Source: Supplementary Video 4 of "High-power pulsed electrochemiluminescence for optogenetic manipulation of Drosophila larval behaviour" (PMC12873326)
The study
The authors build semi-transparent electrochemiluminescence devices (ECLDs), drive them with voltage pulse trains, and test them as light sources for optogenetics in Drosophila larvae.

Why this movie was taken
It is the experimental trial, with companion trials on a control larva raised without all-trans-retinal (ATR) and on a larva placed off the pixel. One first or second instar larva (412-GAL4; 20XUAS-IVS-CsChrimson-mVenus) sits in a water droplet about 3 mm wide on an ECLD pixel. CsChrimson, a light-gated cation channel, is expressed in DnB interneurons; this larva was fed ATR, the cofactor the channel needs. Greyscale, single panel, filmed from below through the device (2x objective) under infrared light, which does not excite CsChrimson. The pixel (2 × 2 mm) appears as a bright square when lit. Trials last 25 s, alternating 4 s light on and 6 s off; recorded at 20 frames per second. No clock or scale bar is printed; the light intensity used in this trial is not stated.

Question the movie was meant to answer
Does the larva's posture or movement differ between light-on and light-off periods, and if so, how and when?

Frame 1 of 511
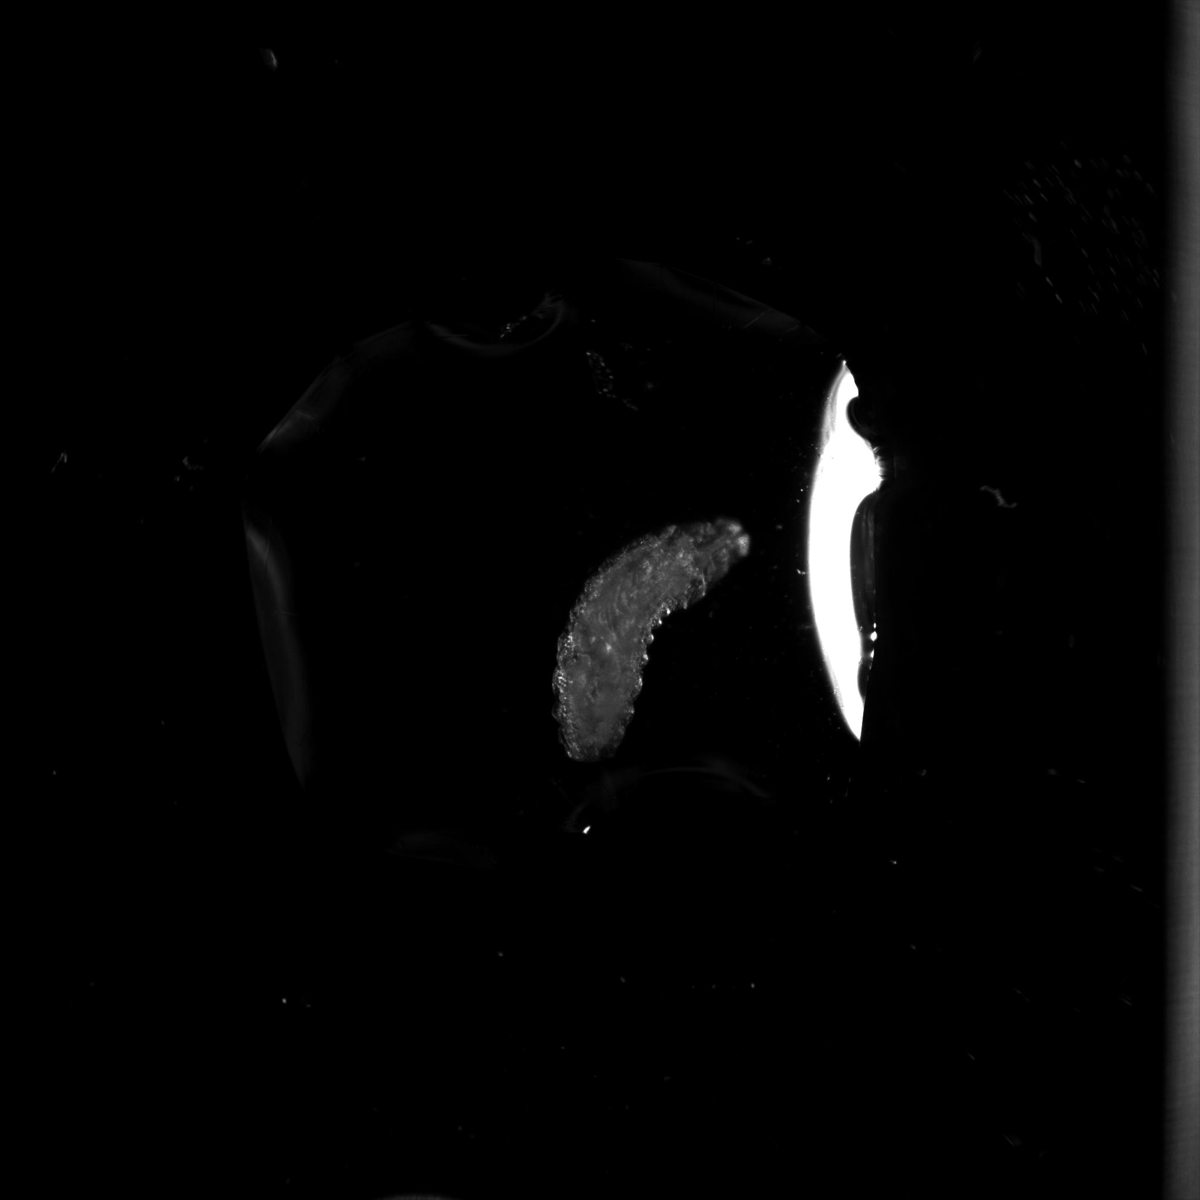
The larva is a segmented, fluid-filled tube whose body-wall muscles are driven by motor circuits in the ventral nerve cord. Crawling normally comes from contraction waves passing from segment to segment, while stronger contraction on one side bends the body. From other work, DnB interneurons receive input from nociceptive and other mechanosensory neurons and promote the C-shaped bend that accompanies escape rolling. Here CsChrimson bypasses the sensory neurons: with ATR bound, the channel should open under the pixel's light, let cations in and depolarise the DnB cells. The experiment asks whether this device emits enough light, through the cuticle, to recruit that bending circuit, and whether the posture relaxes when CsChrimson closes.

At present the pixel is dark, so DnB neurons should be receiving no optogenetic drive; the larva is visible only by scattered infrared. It already holds a smooth, moderate curve, with its tapered end, probably the head, turned to one side and the cuticle gathered into small folds along the concave flank. This is likely spontaneous turning or exploratory bending, so a curved body alone cannot count as a response; a light effect must appear as a change from this baseline, time-locked to the pulses. One frame cannot show whether the larva is moving.

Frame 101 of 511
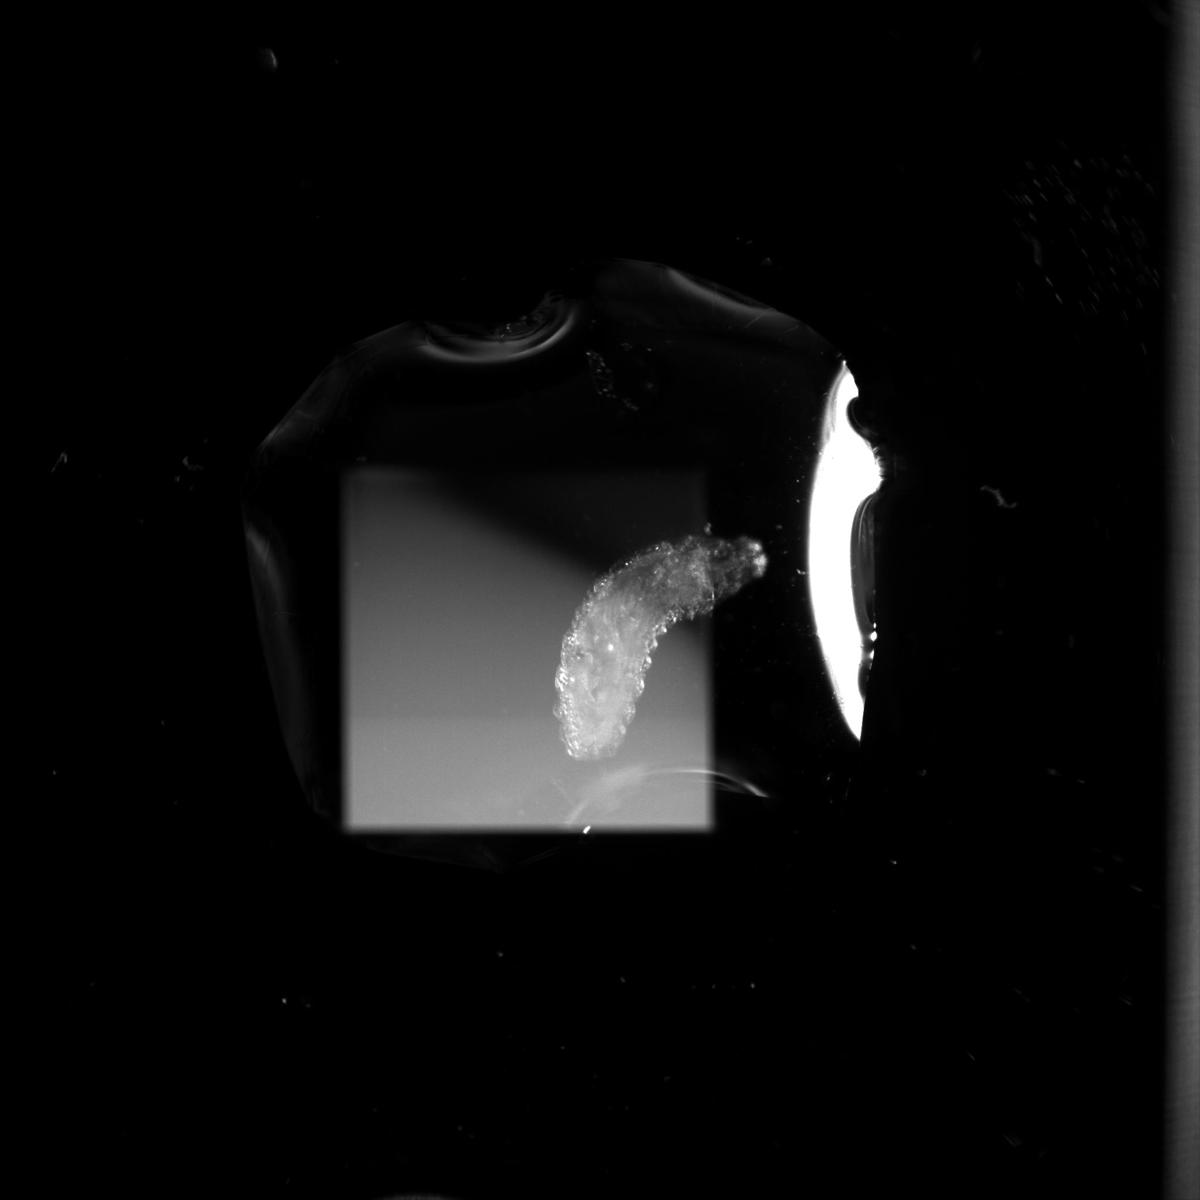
The larva kept moving slowly in the dark, so it has spontaneous movement that any light effect must exceed. Its tapered end crept outward and turned slightly further toward the concave side, mostly early in the interval, while the blunt end stayed put. That looks like the front segments extending and bending, probably exploratory head movement, rather than a crawling wave, which would carry the whole body forward.

The pixel has now come on, and CsChrimson under it should be opening within milliseconds and depolarising DnB neurons. Yet the posture is almost the same as in the last dark moments, so no motor response is visible yet; the light may have been on only briefly, and the circuit and muscles need time to act. The drive may also be uneven: the blunt half lies over the bright area, whereas the tapered half crosses a dimmer region and its tip projects past the edge. If that end is the head, the nerve cord in the front half may receive less light.

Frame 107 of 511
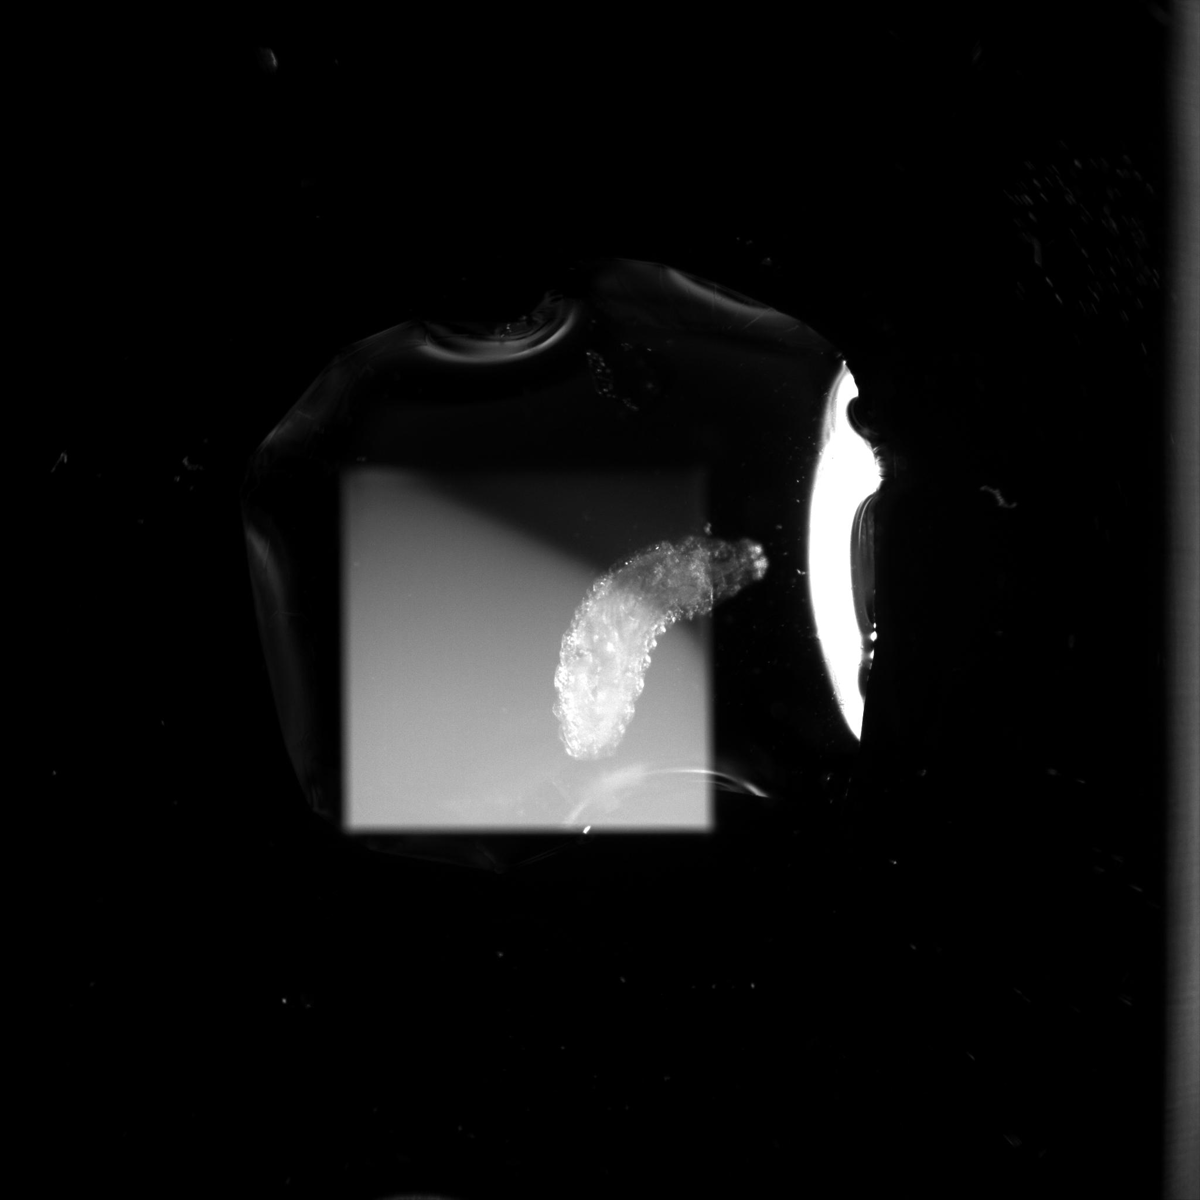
The larva has not yet turned the light into movement. Over about 0.3 s of illumination, its blunt end, the bend at mid-body and the tapered tip all stay where they were, and the folds on the concave side do not visibly deepen. The pixel reached nearly full brightness one frame after the last note, so that note probably caught the very onset of the pulse. The brighter body is pixel light scattered by the tissue, not a sign of neural activity.

CsChrimson channels in lit DnB cells should already be open, since they respond within milliseconds. The delay therefore probably lies downstream: weak light may depolarise DnB neurons slowly, and their drive must still recruit premotor and motor neurons before muscle tension can bend the body. Too little light reaching the nerve cord remains possible. Either way, any response here is not an immediate twitch, and most of the 4 s pulse remains.

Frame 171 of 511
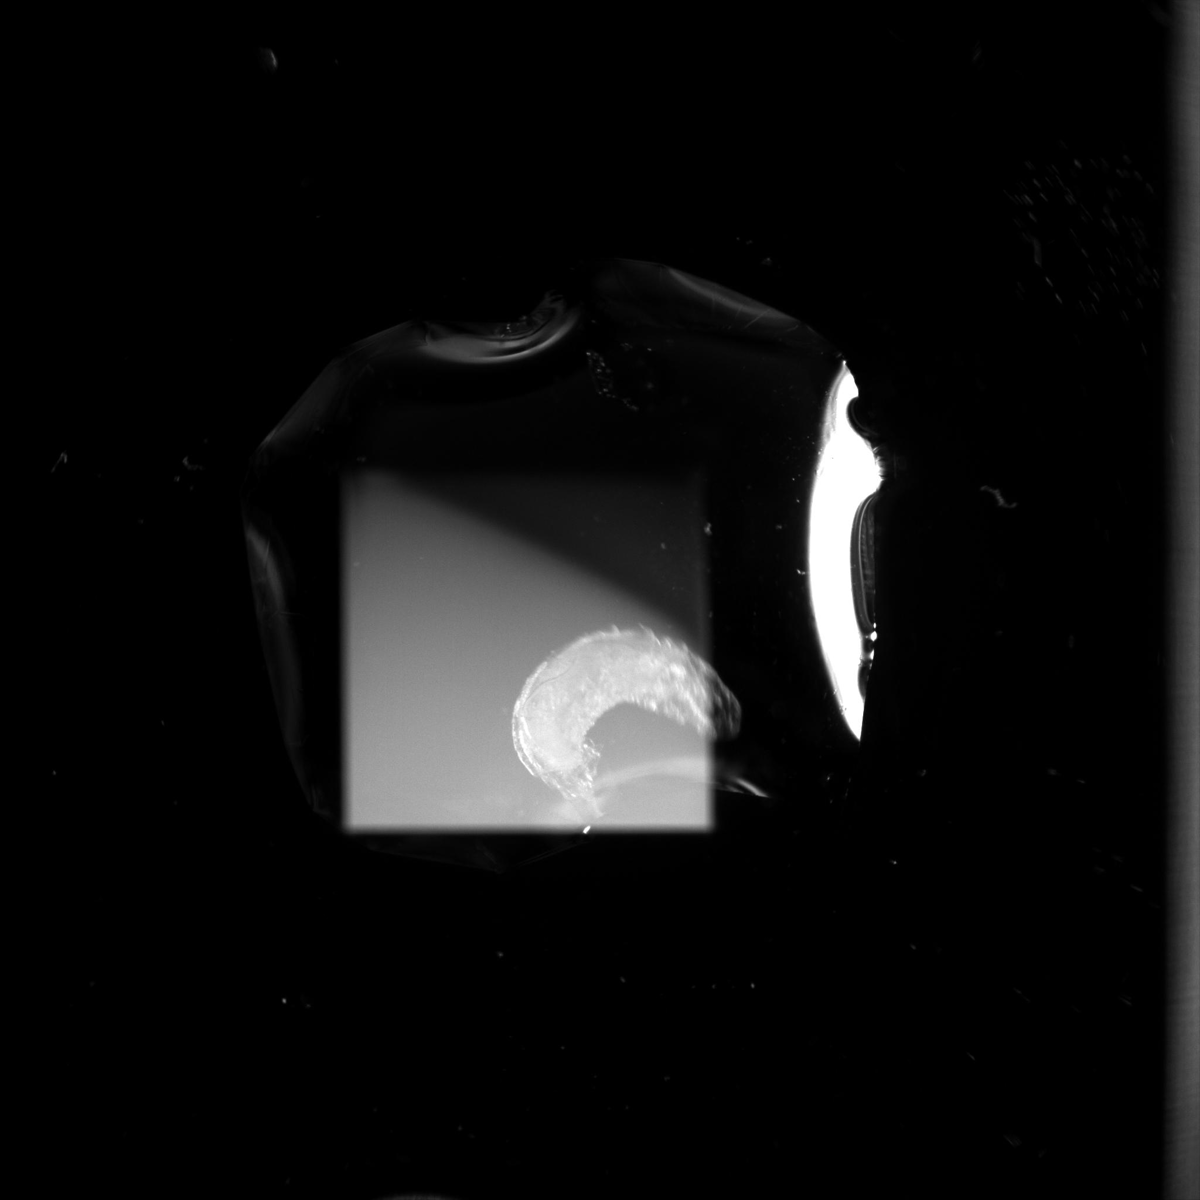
The larva now shows a strong motor response. It stays still until about 0.65 s after light onset, then moves fast enough to blur, and by about 0.95 s its moderate curve has tightened into a C. This fits CsChrimson-driven DnB neurons recruiting motor circuits that shorten muscles on one side, with internal fluid pressure bending the whole tube. The convex cuticle looks smoother and stretched.

The bend is not a steady clamp. It opens between about 2.0 and 2.6 s, until the tail half is almost straight, closes again within 0.2 s and later deepens, all under continuous light. A thin dark line, probably a tracheal trunk, comes and goes just inside the convex flank of the C. The body therefore probably rocks about its long axis as it bends, as in an attempted roll, but no complete roll is evident. The bend stays on its original side, so prior posture may have biased it.

The blunt end has extended a narrow, forked tip. It looks like the tail, which carries the paired posterior spiracles, and supports the tapered end as the head. Timing favours a light response, but relaxation in darkness and repetition remain to be tested.

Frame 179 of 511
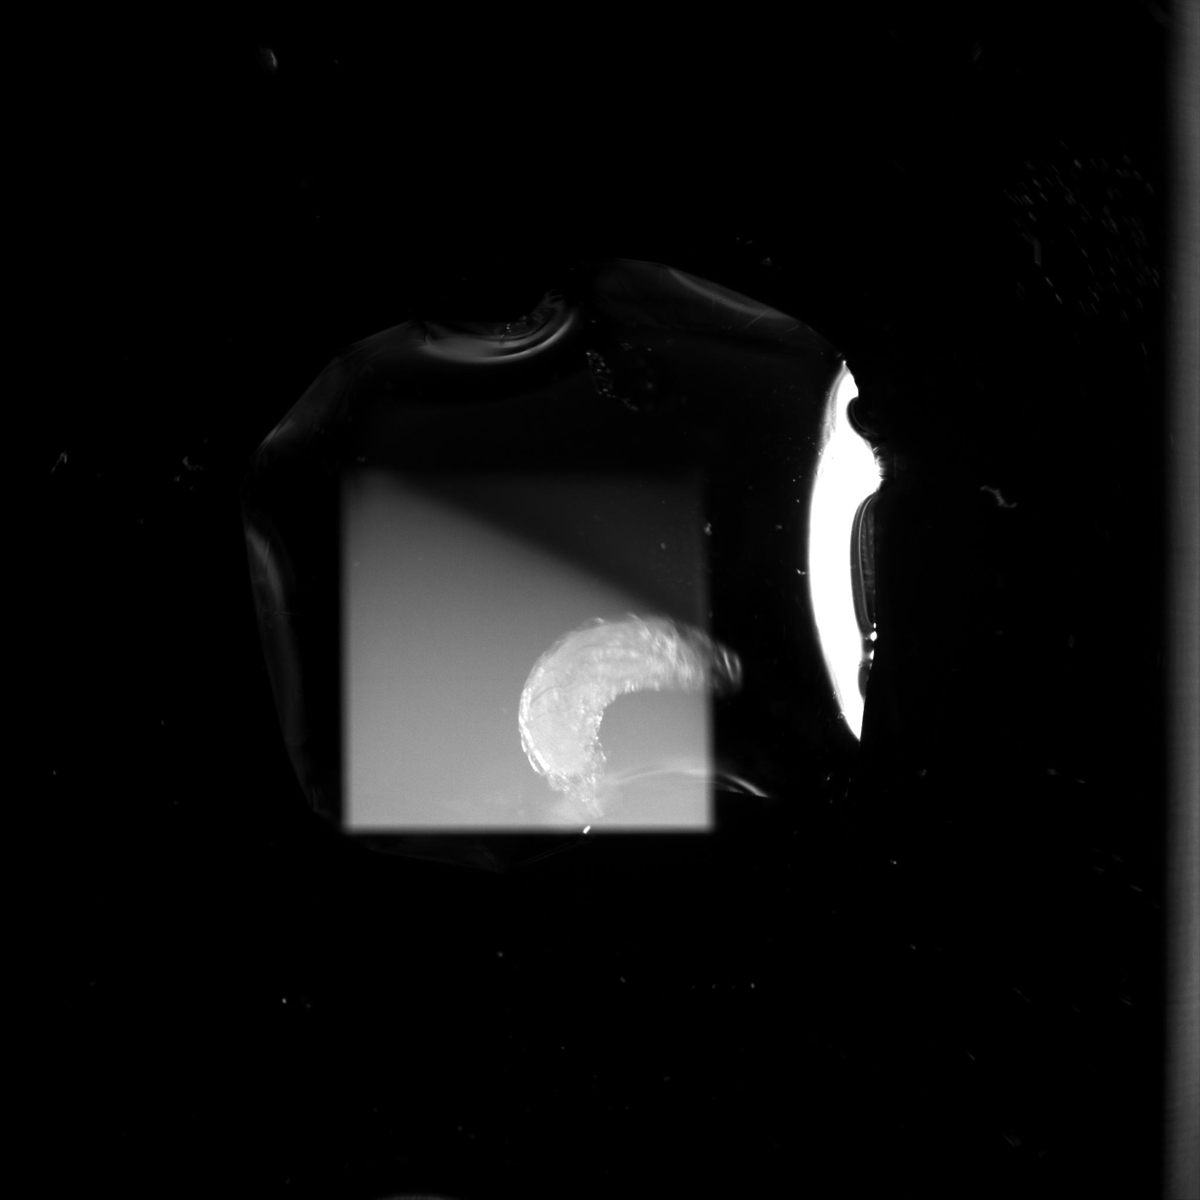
The larva is now opening its C-bend while the light is still on, so this relaxation cannot be caused by CsChrimson closing in darkness. The bend first tightened slightly and held for about 0.2 s. Then, roughly 3.7 s into the pulse, the head half, which projects past the pixel edge, swung outward fast enough to blur, widening the gap between the two ends. The tail tip barely moved, so the opening comes mainly from the head half.

This is the second opening under continuous light, beginning about 1.7 s after the first began, which suggests that DnB drive produces repeated bending and release rather than a fixed posture. Probably the muscles on the concave side lose tension while internal pressure, the elastic cuticle or active contraction on the opposite side straightens the body. Partial channel desensitisation or circuit adaptation could also weaken the bend. Because opening has begun before light-off, any straightening seen just after it will be weak evidence of light dependence; sustained quiet in the dark would be more telling.

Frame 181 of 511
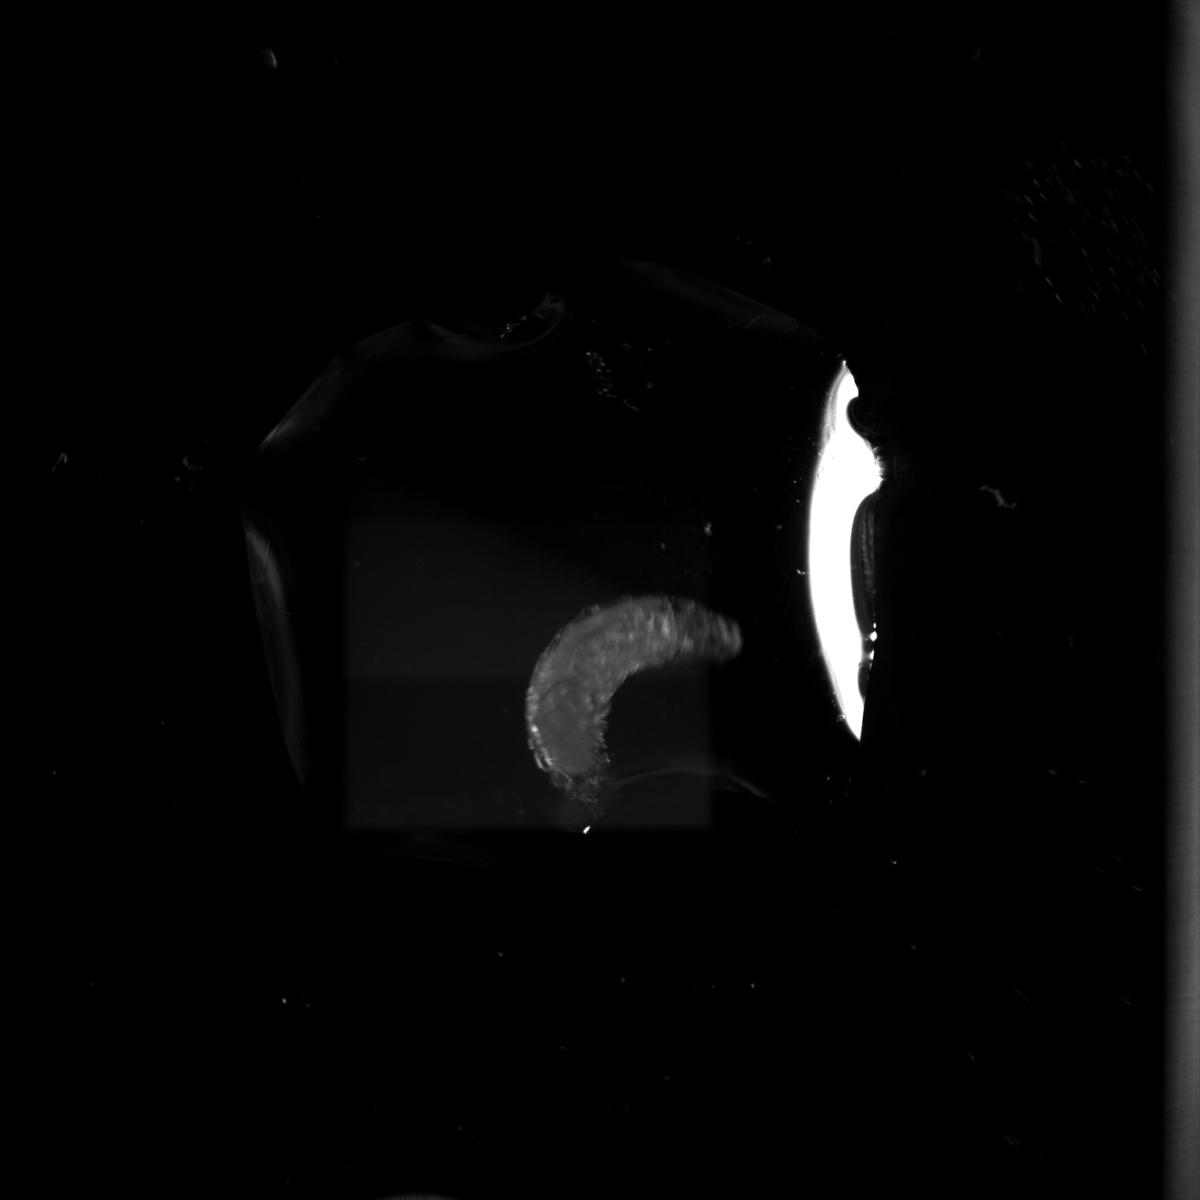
The larva keeps straightening as the pulse ends, carrying on an opening that began under light. The half projecting past the pixel edge swung further outward while the pixel was still bright. It was still moving in the same direction when the light fell to a faint glow, about 4 s after onset. The curve is now broader, and the narrow end has hardly moved, so the release is still mostly in the projecting half.

CsChrimson should be closing within tens of milliseconds, removing the depolarising current from DnB neurons. However, circuit activity and muscle tension probably outlast the current, so this posture still reflects events during the pulse. Because water damps motion quickly at this size, elastic recoil, internal pressure or active contraction on the opposite side probably drives the opening, rather than coasting. The dimmer body reflects lost pixel light, not reduced neural activity. Whether the larva now becomes quiet, or bends again without light, is the real test.

